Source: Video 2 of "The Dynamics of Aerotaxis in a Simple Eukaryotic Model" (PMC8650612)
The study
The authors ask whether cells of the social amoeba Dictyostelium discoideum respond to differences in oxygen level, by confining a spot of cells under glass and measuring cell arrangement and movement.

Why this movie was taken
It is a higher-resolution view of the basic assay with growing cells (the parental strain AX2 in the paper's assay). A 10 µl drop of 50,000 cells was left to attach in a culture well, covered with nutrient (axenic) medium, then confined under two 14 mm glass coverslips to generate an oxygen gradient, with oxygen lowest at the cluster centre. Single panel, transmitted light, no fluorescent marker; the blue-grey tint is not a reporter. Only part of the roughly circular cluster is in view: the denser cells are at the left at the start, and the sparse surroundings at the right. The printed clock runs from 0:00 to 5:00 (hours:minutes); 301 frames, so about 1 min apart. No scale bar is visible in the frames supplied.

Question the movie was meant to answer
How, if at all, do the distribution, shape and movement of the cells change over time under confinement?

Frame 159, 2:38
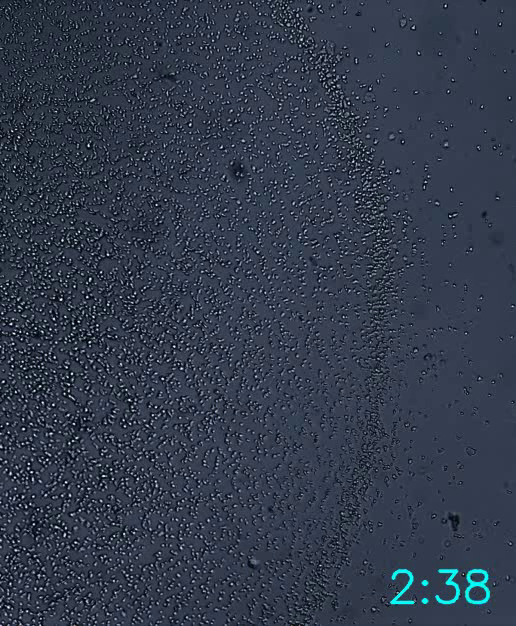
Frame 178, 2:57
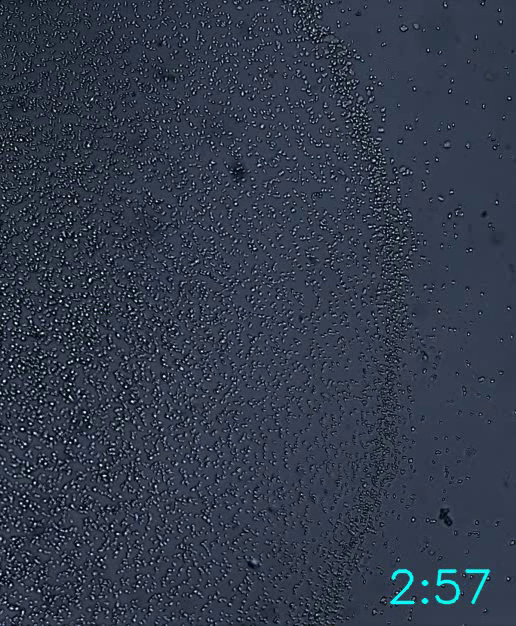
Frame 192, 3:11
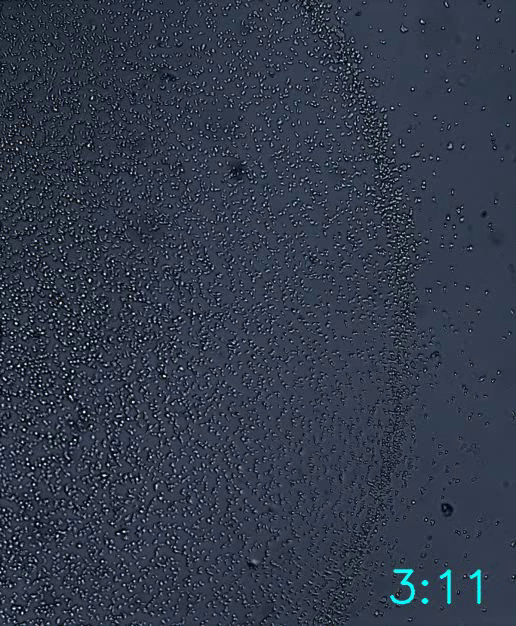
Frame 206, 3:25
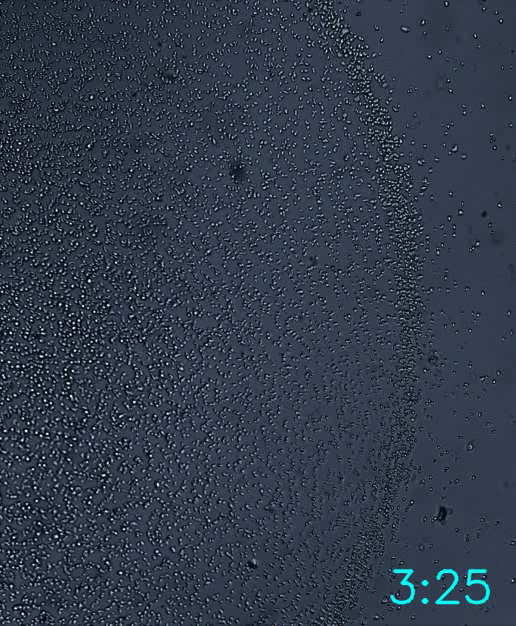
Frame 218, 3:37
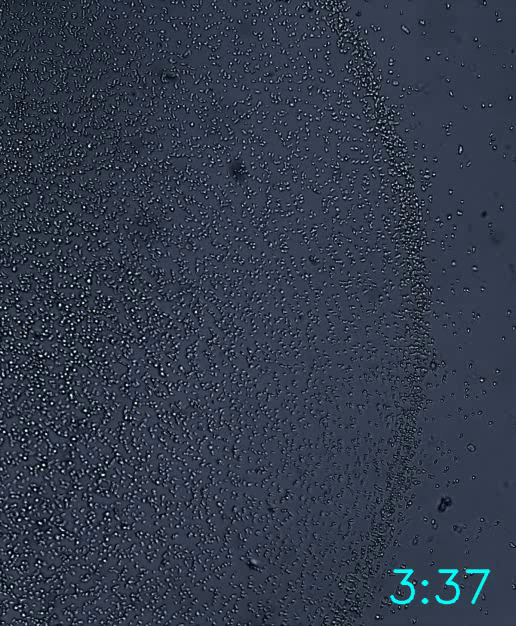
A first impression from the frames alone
The band keeps a constant width of about four cells while its speed roughly halves. Seen: from 2:38 to 5:00 the band stays close to four cells wide and dense, while its advance falls from about eight to about four cell diameters per hour. Established: in simple drift-plus-random-motility travelling bands, width is set by random motility relative to speed, so a slowing band should broaden unless something compensates. Inference: either random motility within the band falls in step with speed, or the band is held together by something other than the mean drift that carries it. Candidates are a steep local bias at the rear with a cut-off at the front, cell-cell adhesion, or a packing limit. None of the notes explains why width and speed are uncoupled.

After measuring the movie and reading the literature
Slowing amoeba band shows no lasting broadening
As a ring of oxygen-seeking amoebae slows by roughly 40 per cent it briefly widens and then narrows again at steady crowding, and the cells in it also wander less, so width and speed are less at odds than they looked.

The deciding tests cannot be run here: no adhesion mutant, starting density or oxygen map accompanies these movies, so what holds the band together is untested.

Dictyostelium cells trapped under glass use up their oxygen and send out a dense ring. The first reader saw it slow by half between 2:38 and 5:00 at a width of four cells, and argued that a slowing band ought to spread.

Outward speed falls from 0.64 to 0.40 px/min in the window, 38%; a halving needs an earlier start. Width is about four cells but not constant. It rises from 24.5 px at 2:00 to 28-29 px near 3:00, while the ring slows, then falls to 24.9 px; across the stated window the fitted change is -13 to -15%. So there is no net broadening from 2:00 to the end, yet there is a temporary one. The leading edge is shorter on the fitted trend but fluctuates; the trailing edge is steady. Crowding is flat by coverage and counts.

Two of two growing-cell movies narrow late at constant peak coverage: this one and Movie 1 (speed down 60%, width down about 20%). The one starving movie with a ring goes against it: the band widened from 35 to 48 px as it slowed, then showed no clear trend. The claim is therefore limited to these two growing-cell movies.

The reader asked whether random motility falls with speed. Partly: linked cells give 15-23%, image decorrelation 42%, and these disagree. Motility over speed changed by between -8% and +36%, so little broadening is expected. The premise is also too general: with bias behind and none ahead, rear length depends on bias minus speed (my derivation).

The plainest reading is a nearly packed ring whose width follows cell supply. The source argues this for 10-24 h: constant density, width shrinking by fixed ring area (Fig 3E,F). Fig 2B shows steady peak height in our window; Figs 3B and 7A show the slowing. Strict conservation fits poorly: it predicts about 6% narrowing from Fig 2B radii, less than measured, and excess per unit length stayed constant on a growing ring. Cochet-Escartin and colleagues report constant width, density and speed after a transient; Rieu and colleagues dispute conservation and call this paper's data possibly a transient.

New is only the joint measurement of width and motility during slowing. The finding is largely ordinary.

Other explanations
1) Rear bias with an oxygen threshold at the front (go-or-grow drift; about 0.5 as a contributor). In steady drift-diffusion, bias chi behind and none ahead, rear length is D/(chi-v), front length D/v (my derivation). A slower band need not broaden at the back. For: trailing length steady (x1.03). Against: the front should lengthen as v falls unless D falls too; it was shorter overall and not monotonic.
2) Random motility falls in step with speed (about 0.35 as full explanation). For: correlation x0.58 against speed x0.63. Against: tracked D falls only x0.77-0.85; image correlation shows the trailing zone slowing too (0.83 to 0.47 px2/min), so it is not band-specific.
3) Cell-cell adhesion (about 0.15). For: starved cells later clump; adhesion makes hypoxic domains in PMC9925768. Against: band cells keep diffusing. No adhesion mutant, so not excluded.
4) Transient only: the window catches a ring still crossing the initial spot, so no steady width-speed law applies (about 0.5 as a contributor). For: early widening, and PMC8924511 says so. 
5) Measurement artefact (about 0.1): saturating coverage, failed encoding control. Against: counted density is flat and Movie 1 narrows too.
Probabilities overlap.

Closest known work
Nearest: PMC8650612 (source, opened): constant density, shrinking width, fixed-number explanation, but width only in 10-24 h, at constant speed.
PMC8378850 Cochet-Escartin 2021 (opened by passages): same kind of assay, fewer cells; after a transient, ring density, width and speed all constant; cellular Potts model gives constant width; without division the ring slows, stops and cells disperse; D is higher at low oxygen (40 against 19 um2/min). No width against speed during the transient in the passages read.
PMC8924511 Rieu 2022 commentary (opened): the source may have caught a transient only; ring cells leak to the bulk and divide; disputes number conservation.
PMC9925768 (opened by passages): adhesion against aerotaxis sets hypoxic domain size; domains, not a moving ring.
PMC5988668, PMC8536744 (search only, not opened): bacterial travelling bands.
Left as new: only the joint measurement of width, edges and motility against speed in the slowing transient.

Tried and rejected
Debris registration for drift: unreliable, moving cells dominate the patch; debris self-correlation as an encoding control also failed. Peak-count profiles for width: too noisy. Circle fits for exact radius: centre drifts. First tracking script returned nothing, rerun faster. My earlier count of 2 of 3 repeats was too generous to Movie 3 and is withdrawn. Not possible here: adhesion mutants, changed starting density, oxygen maps with the cells. Not done: motility in Movies 1 and 3, and a per-segment narrowing count.

